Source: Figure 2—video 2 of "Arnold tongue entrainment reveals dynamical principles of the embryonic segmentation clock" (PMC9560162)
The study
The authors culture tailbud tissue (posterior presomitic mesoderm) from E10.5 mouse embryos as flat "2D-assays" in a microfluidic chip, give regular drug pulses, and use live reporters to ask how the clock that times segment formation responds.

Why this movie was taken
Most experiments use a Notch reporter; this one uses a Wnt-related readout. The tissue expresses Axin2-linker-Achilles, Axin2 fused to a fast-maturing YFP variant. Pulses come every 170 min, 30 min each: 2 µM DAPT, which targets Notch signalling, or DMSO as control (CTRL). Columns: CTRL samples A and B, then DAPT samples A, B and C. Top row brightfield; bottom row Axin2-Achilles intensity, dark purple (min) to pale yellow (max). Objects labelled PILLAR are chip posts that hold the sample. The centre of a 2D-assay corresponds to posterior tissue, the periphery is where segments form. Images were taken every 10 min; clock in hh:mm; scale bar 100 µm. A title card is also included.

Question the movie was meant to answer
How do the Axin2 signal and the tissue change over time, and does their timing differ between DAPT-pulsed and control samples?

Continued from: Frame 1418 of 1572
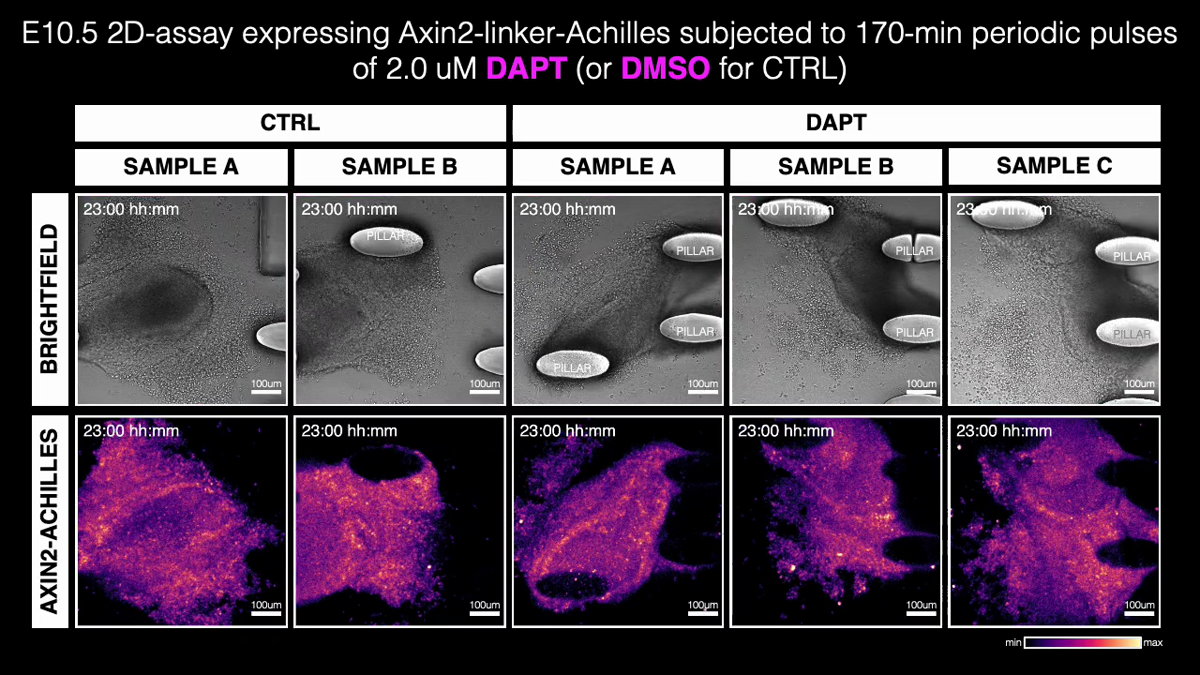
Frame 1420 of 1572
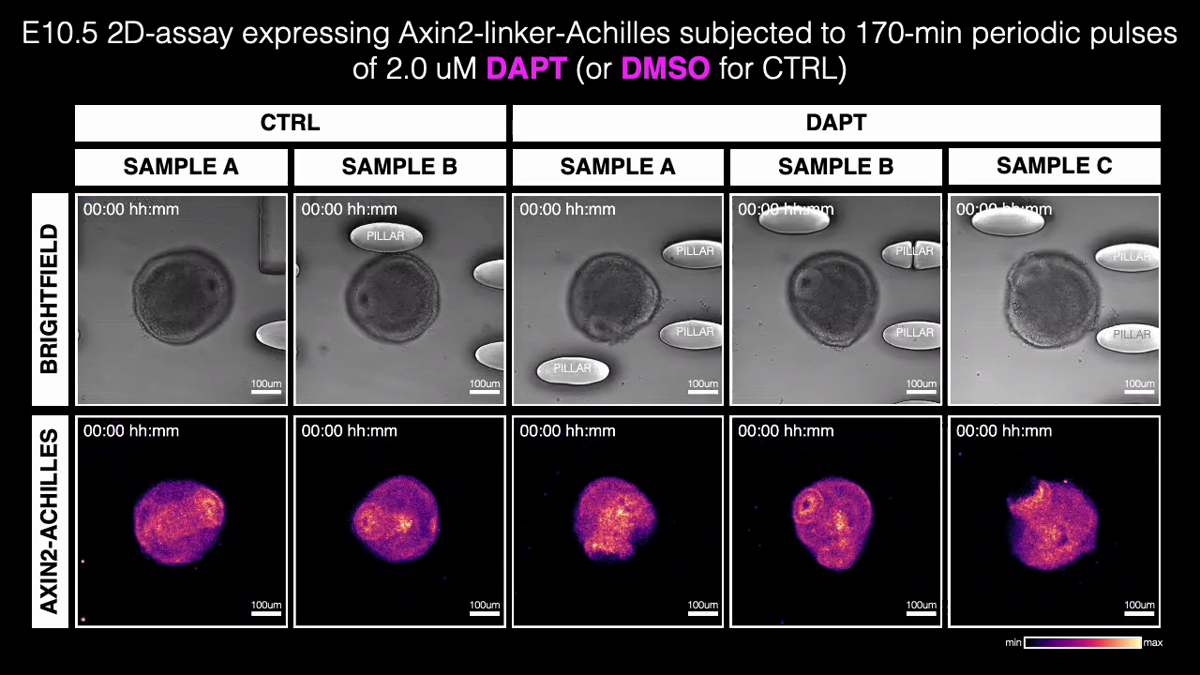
The clock has returned from 23:00 to 00:00, so the compact discs are the original explants replayed, not tissue rounding up again, and no Axin2 cycle is added.

Set side by side, the two ends show what culture built. Control A begins with a broad high-Axin2 band across its middle, but by 23:00 its dense core is lower in Axin2 than the arcs beside it. The arrangement of arcs around a core therefore arose during culture. All five explants also spread to roughly two and a half to three and a half times their starting area within the field, yet much of their tissue still carries Axin2 within the starting range. Since the reporter can fade in little over an hour in the peripheral bands, cells are probably still making it late on.

The pits in both controls and DAPT B all lie within high-Axin2 domains at the start. Later, the rounded domains that could still be followed showed little of the mesoderm's two-hour rhythm. Together these support a lumen-lined epithelium, such as neural tube or hindgut, although local thickness could contribute to its level.

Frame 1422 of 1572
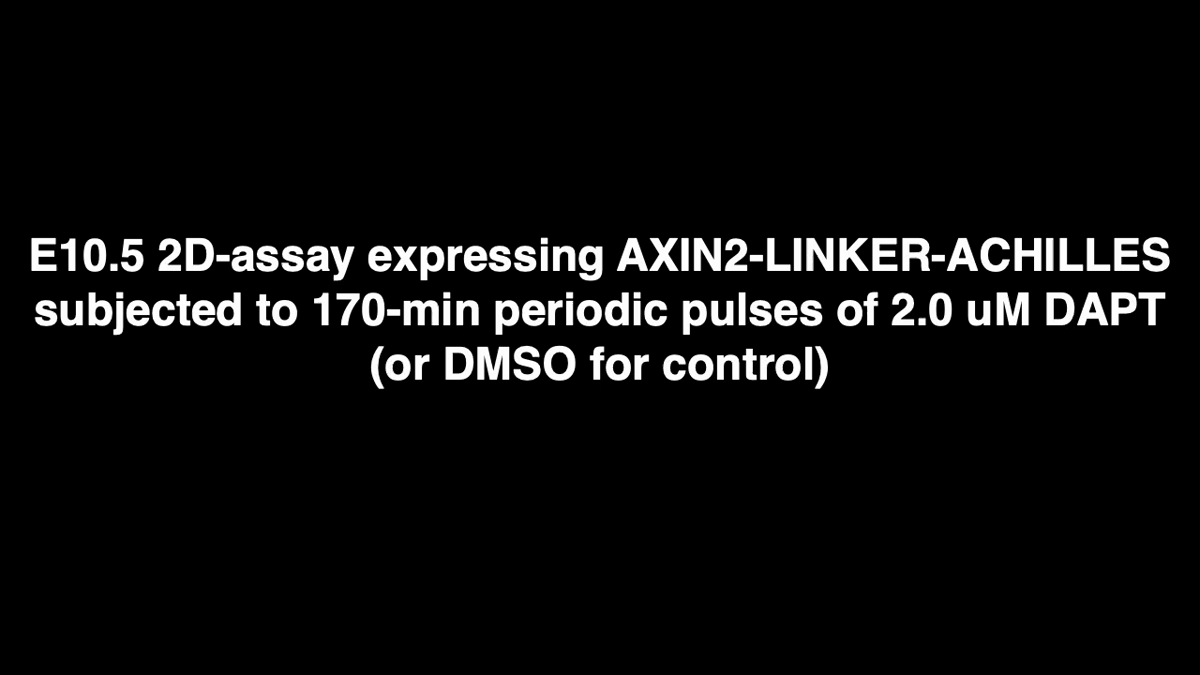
No tissue is in view here; the title card adds no new Axin2 cycle, but it restates the design that gives the earlier timing its meaning. The controls received DMSO on the same 170-min schedule, so their mesoderm met the same solvent and medium changes, yet it kept an Axin2 cycle of about two hours, with the two samples out of step with each other. Flow or solvent alone is therefore an unlikely cause of the roughly 170–180-min rhythm in DAPT A, B and C. Periodic loss of Notch cleavage is the likelier cue, probably reaching Axin2 through coupling between the Notch and Wnt rhythms: in other mouse explants, strong DAPT treatment for hours removes most Axin2 expression from the presomitic mesoderm (PMC2739441).

The control period matches the two-hour cycles known in mouse presomitic mesoderm (PMC2680047), and the DAPT samples ran at that pace too before about 10 hours. Their clock thus seems to slow to the imposed period rather than to differ from the start. Cells also slow naturally near the periphery, but the controls show no comparable slowing tissue-wide. A different pulse interval would be the stronger test.

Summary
Presomitic mesoderm cells carry coupled Notch and Wnt rhythms. Wnt/β-catenin switches on Axin2, whose protein helps destroy β-catenin, so Axin2-Achilles reports this feedback at the protein level. In all five compact explants Axin2 rises to about 00:30 and falls by 02:00, before the first marked pulse at 02:20. Mesoderm cells then crawl outward and flatten each explant about threefold by 10:10, while rounded, probably axial domains keep high Axin2. From about 3 hours the mesoderm of every explant, control and DAPT, shows a shallow Axin2 rhythm of about two hours, only a few per cent of the level and easily missed by eye.

From about 12:20 the rhythm also produces narrow bands near the periphery. Control bands are replaced about every two hours by new ones nearer the core (about 40 µm per step in control A). DAPT bands recur about every three hours, with steps of about 85 µm: in DAPT C at 13:20–14:20, 16:20–17:20 and 19:40–20:20, again by 23:00, with DAPT B and, more weakly, A alongside. Furrows in both controls and DAPT B suggest that segment boundaries form, consuming unsegmented mesoderm from the rim inward.

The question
Yes, timing differs, and mainly in period. Controls crest about every 110–125 minutes throughout (control A at 12:00, 14:00, 15:50, 17:50, 19:50; control B out of step with it). DAPT samples run at the same pace until about 10:00, then slow: DAPT A crests at 13:50, 16:40, 19:40 and 22:30, DAPT B at 13:50, 16:30 and 19:50, DAPT C at 13:00, 16:20, 19:00 and 21:50, each within about 40 minutes of a pulse onset (13:40, 16:30, 19:20, 22:10). This fits entrainment to 170 minutes after several doses. Agreement among DAPT samples alone is weaker evidence, because they and control A already shared similar phases at 8–10 hours. The clearest stretches end at frames 922/1344 and 996/1418; those before 10:10 supply the shared two-hour baseline. Two controls and three or four slow cycles limit the proof. Spreading looks alike in both groups.

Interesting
1. The DAPT clock slows only after three or four pulses. Repeated small phase shifts may accumulate until the rhythm locks. Confidence is moderate: the change in period is measured, its mechanism is not. Pulses at 120 or 130 minutes, and single pulses at known phases, would test this with Axin2 and a Notch reporter in the same explant.

2. DAPT bands step inward about twice as far as control A's. A slower clock should mark off longer segments if the tissue matures at an unchanged rate. Confidence is low, since retraction between posts also moves bands. Mesp2 imaging with tracked cells would separate these.

3. Rounded high-Axin2 domains stay compact and show little of the two-hour rhythm, with or without DAPT. Control A's later breaks up, while control B's slides out of view rather than fading. They may be neural tube or gut epithelium. Confidence is moderate, because thickness could raise their signal but would not explain the weak rhythm. SOX2, FOXA2 and E-cadherin staining, with a constitutive reporter for normalisation, would identify them.

